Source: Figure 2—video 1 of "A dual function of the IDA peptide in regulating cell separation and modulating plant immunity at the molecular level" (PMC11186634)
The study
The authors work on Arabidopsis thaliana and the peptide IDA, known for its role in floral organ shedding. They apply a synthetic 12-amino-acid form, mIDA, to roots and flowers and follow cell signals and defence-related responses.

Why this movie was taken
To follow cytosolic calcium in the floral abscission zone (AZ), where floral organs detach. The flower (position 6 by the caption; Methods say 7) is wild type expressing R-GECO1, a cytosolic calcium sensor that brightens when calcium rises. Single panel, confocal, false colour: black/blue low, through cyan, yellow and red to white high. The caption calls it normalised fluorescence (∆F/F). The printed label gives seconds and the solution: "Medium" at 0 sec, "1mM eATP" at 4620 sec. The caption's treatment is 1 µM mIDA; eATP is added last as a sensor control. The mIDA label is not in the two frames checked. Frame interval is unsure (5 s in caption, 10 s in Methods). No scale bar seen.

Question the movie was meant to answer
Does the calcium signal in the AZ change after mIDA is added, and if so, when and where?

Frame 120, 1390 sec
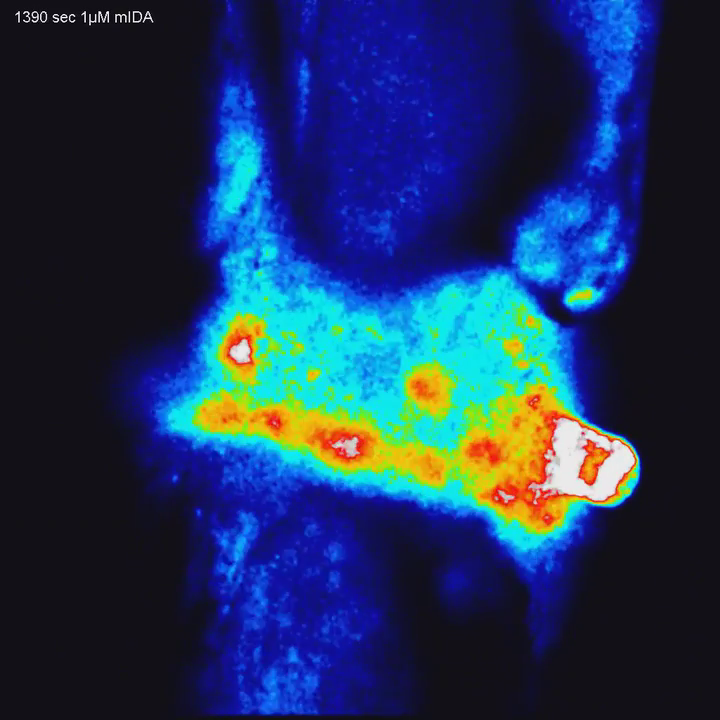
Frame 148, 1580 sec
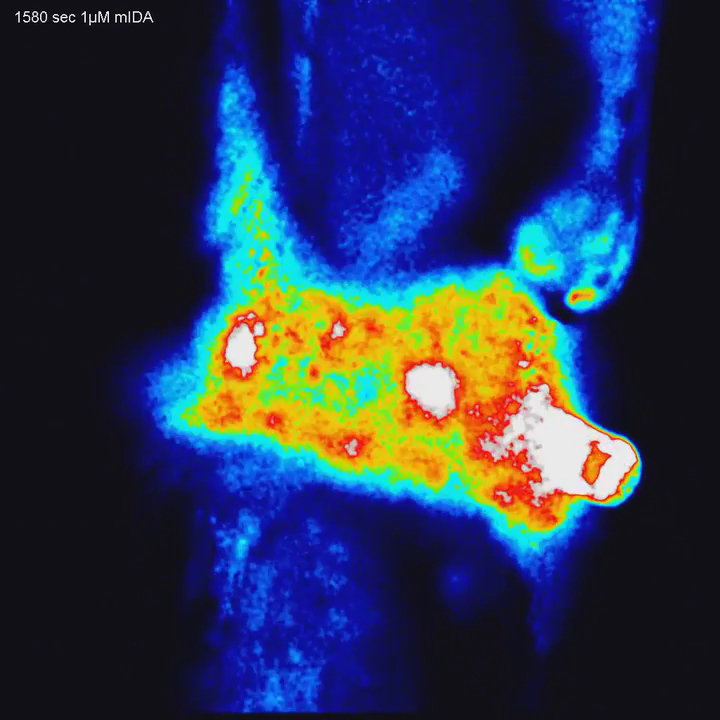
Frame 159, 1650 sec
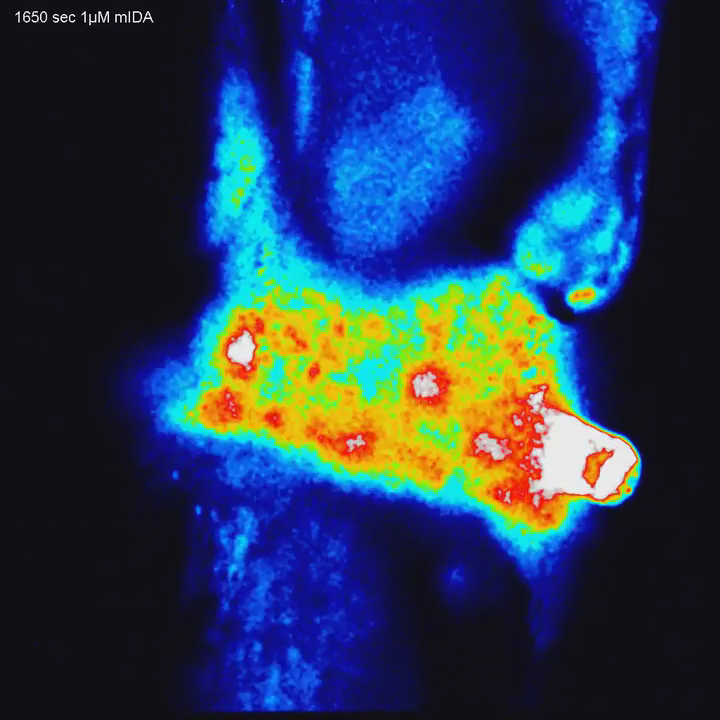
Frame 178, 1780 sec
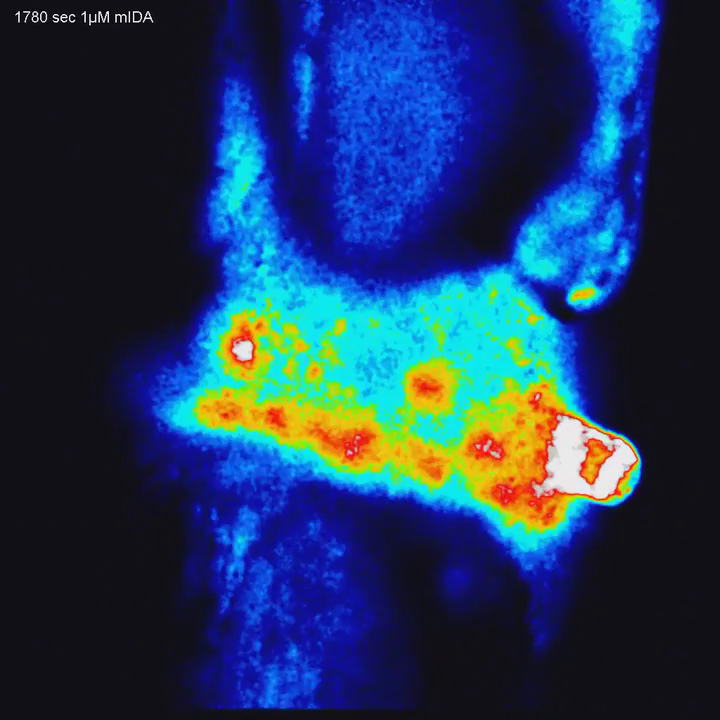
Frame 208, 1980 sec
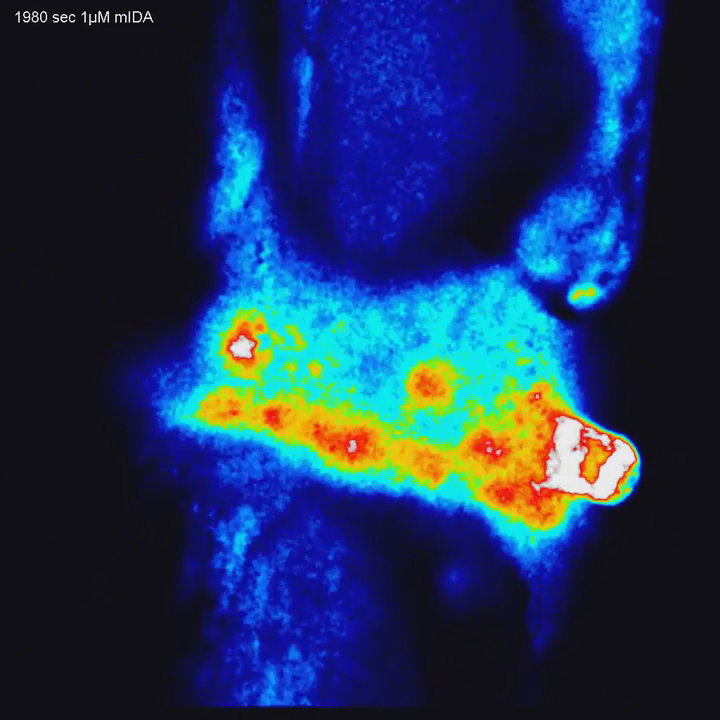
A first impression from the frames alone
One lower-edge hot spot brightens before each wave and fades as the wave begins elsewhere. Seen: this spot saturates near the mIDA switch (clear at 1270 s) and weakens as the wave develops from the shoulder. It is again a distinct saturated blob at 4090 s, about 100 s after eATP is labelled and shortly before that wave starts at the filament base and shoulder; by 4160 s only small saturated specks remain there while both sides saturate. The spot is not the origin of either wave. Inference: these cells may sense ligand or fluid change first, then enter a refractory state. The first rise starts at about 550 s, still labelled medium, and the spot also strengthens slowly before eATP, so a spontaneous slow cycle or focus drift is possible.

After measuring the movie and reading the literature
Small AZ spot brightens once before calcium wave
In one flower, one small patch of the shedding zone brightened by itself about four minutes before the peptide-triggered calcium wave, but this happened before one of two waves only, and nothing shows that the patch senses the peptide first or becomes refractory.

What cannot be tested comes first. There is one mIDA flower movie, no mock addition in that flower, no reference channel and only false-colour data near saturation. Cause is therefore open.

What is seen: a spot-specific rise before 1 of 2 waves. One patch in the lower band brightens from about frame 84, saturates by frames 101-108 and loses most of its gain by the time the mIDA wave has developed. The change is about 45 pixels wide, nearby band sites stay almost flat, and the image is stable. A local calcium transient that does not spread is the likeliest reading. Its decline starts before the wave and then steepens with it.

The second half fails. Before eATP the spot brightens slowly over about ten minutes together with most of the abscission zone. It gains somewhat more than its neighbours, with a local excess of about 15 index units, but there is no distinct event, and the dip at wave onset is shared.

The printed clock misleads. It jumps ten minutes where the label switches to mIDA, while the images continue unbroken. A whole-tissue step at 4.8 min, a similar step in the control and the paper's own 5 min mark suggest addition near frame 45. By inference the spot fired about five minutes after peptide and four before the wave.

Does it sense ligand first? The filament base acts earlier and another site fires at 27 min. Outside the waves only 3 AZ-body sites exceed 20 units: spot, shoulder and R3; two of them lie between addition and wave. The control flower has none above 20 but four smaller events, so it is quieter, not silent, and it is also dimmer. The medium window holds about ten usable images and includes one filament event. A peptide effect remains possible but weakly supported. Refractoriness has no support, since band sites that never pre-fired respond as little to mIDA; the spot's own eATP onset is too near ceiling to time.

The paper describes one wave. Its ROI for this flower averages the spot away. Of the six other flowers plotted, two show small early deflections without spatial detail. Whole-flower aequorin rises within minutes of mIDA, also without spatial detail. The nearest paper opened reports patchy leaf responses to flg22.

Decisive test: raw stacks of all mIDA and control flowers, local transients counted before and after addition, plus a mock addition.

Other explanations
1. Early mIDA-evoked local response (about 15%). For: if addition was at 5 min the spot follows it by 4.5-6 min; shoulder site ramps before the wave; control has no event above 20. Against: spot is not first (filament earlier); R3 fires 22 min after addition; a filament site already has a 26-unit event in medium at u20; the usable medium window is only about 10 images, so zero AZ-body events there says little; the control is not silent (4 small events above 12) and has a smaller bright area (1,301 versus 4,351 sampled pixels) and a dimmer signal.

2. Refractory state (<5%). Lower-band sites that never pre-fired respond as little to the mIDA wave (bandL, L1, R1 amplitude 6-11), and the spot saturates under eATP near its neighbours' time. Against my rejection: the spot is so near ceiling that its own eATP onset cannot be timed.

3. Fluid or touch effect of pipetting (about 10%). Peptide is added to the chamber, not flowed; spot rises about 4.5 min after the u29 step. No mock addition to test it.

4. Focus or local movement (about 10%). Neighbours and position stable for event 1; more plausible for the later ramp, when shifts reach about 3 px.

5. Label splice artefact (<2%): no discontinuity.

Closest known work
Nearest opened: PMC8712724 (passages), R-GECO1-mTurquoise leaf imaging after flg22, few-cell ROIs, oscillatory-like signatures and distinct local waves. Same: patchy local calcium behaviour after a peptide. Differs: leaf and flg22. Left as new: only one local pre-wave rise in the floral AZ of one flower.

PMC11186634 (source, opened): same flower; reports the wave, not the spot.

PMC13164986 (passages): review of refractory calcium behaviour to a repeated identical stimulus. No comparable test here.

PMC6771588 (not opened, abstract opening only): ABA-linked guard-cell calcium signals.

No paper found on local AZ transients before an IDA wave; search covers titles and abstracts only.

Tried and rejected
- Spot-specific repeat before eATP: rejected as the main effect, though the spot and one nearby site show a modest local excess of about 15 units.
- Fade caused by each wave: decline starts before the mIDA wave; dip at eATP shared by neighbours.
- Spot as earliest site: filament base earlier.
- Quiet control: my first detector used one threshold and found 1 control event. Rerun with shorter windows it found 4 above 12, none above 20, so the control is quieter, not silent.
- Quiet medium phase: not shown; one filament event at u20, short window.
- Real 10-min gap at frame 90: no discontinuity.
- Detector hits at (524,232), (272,248), (468,280) are at moving or refocused edges; spikes at (228,260) may be movement. Filament events may also include movement.
- Checks gave no result; redone.

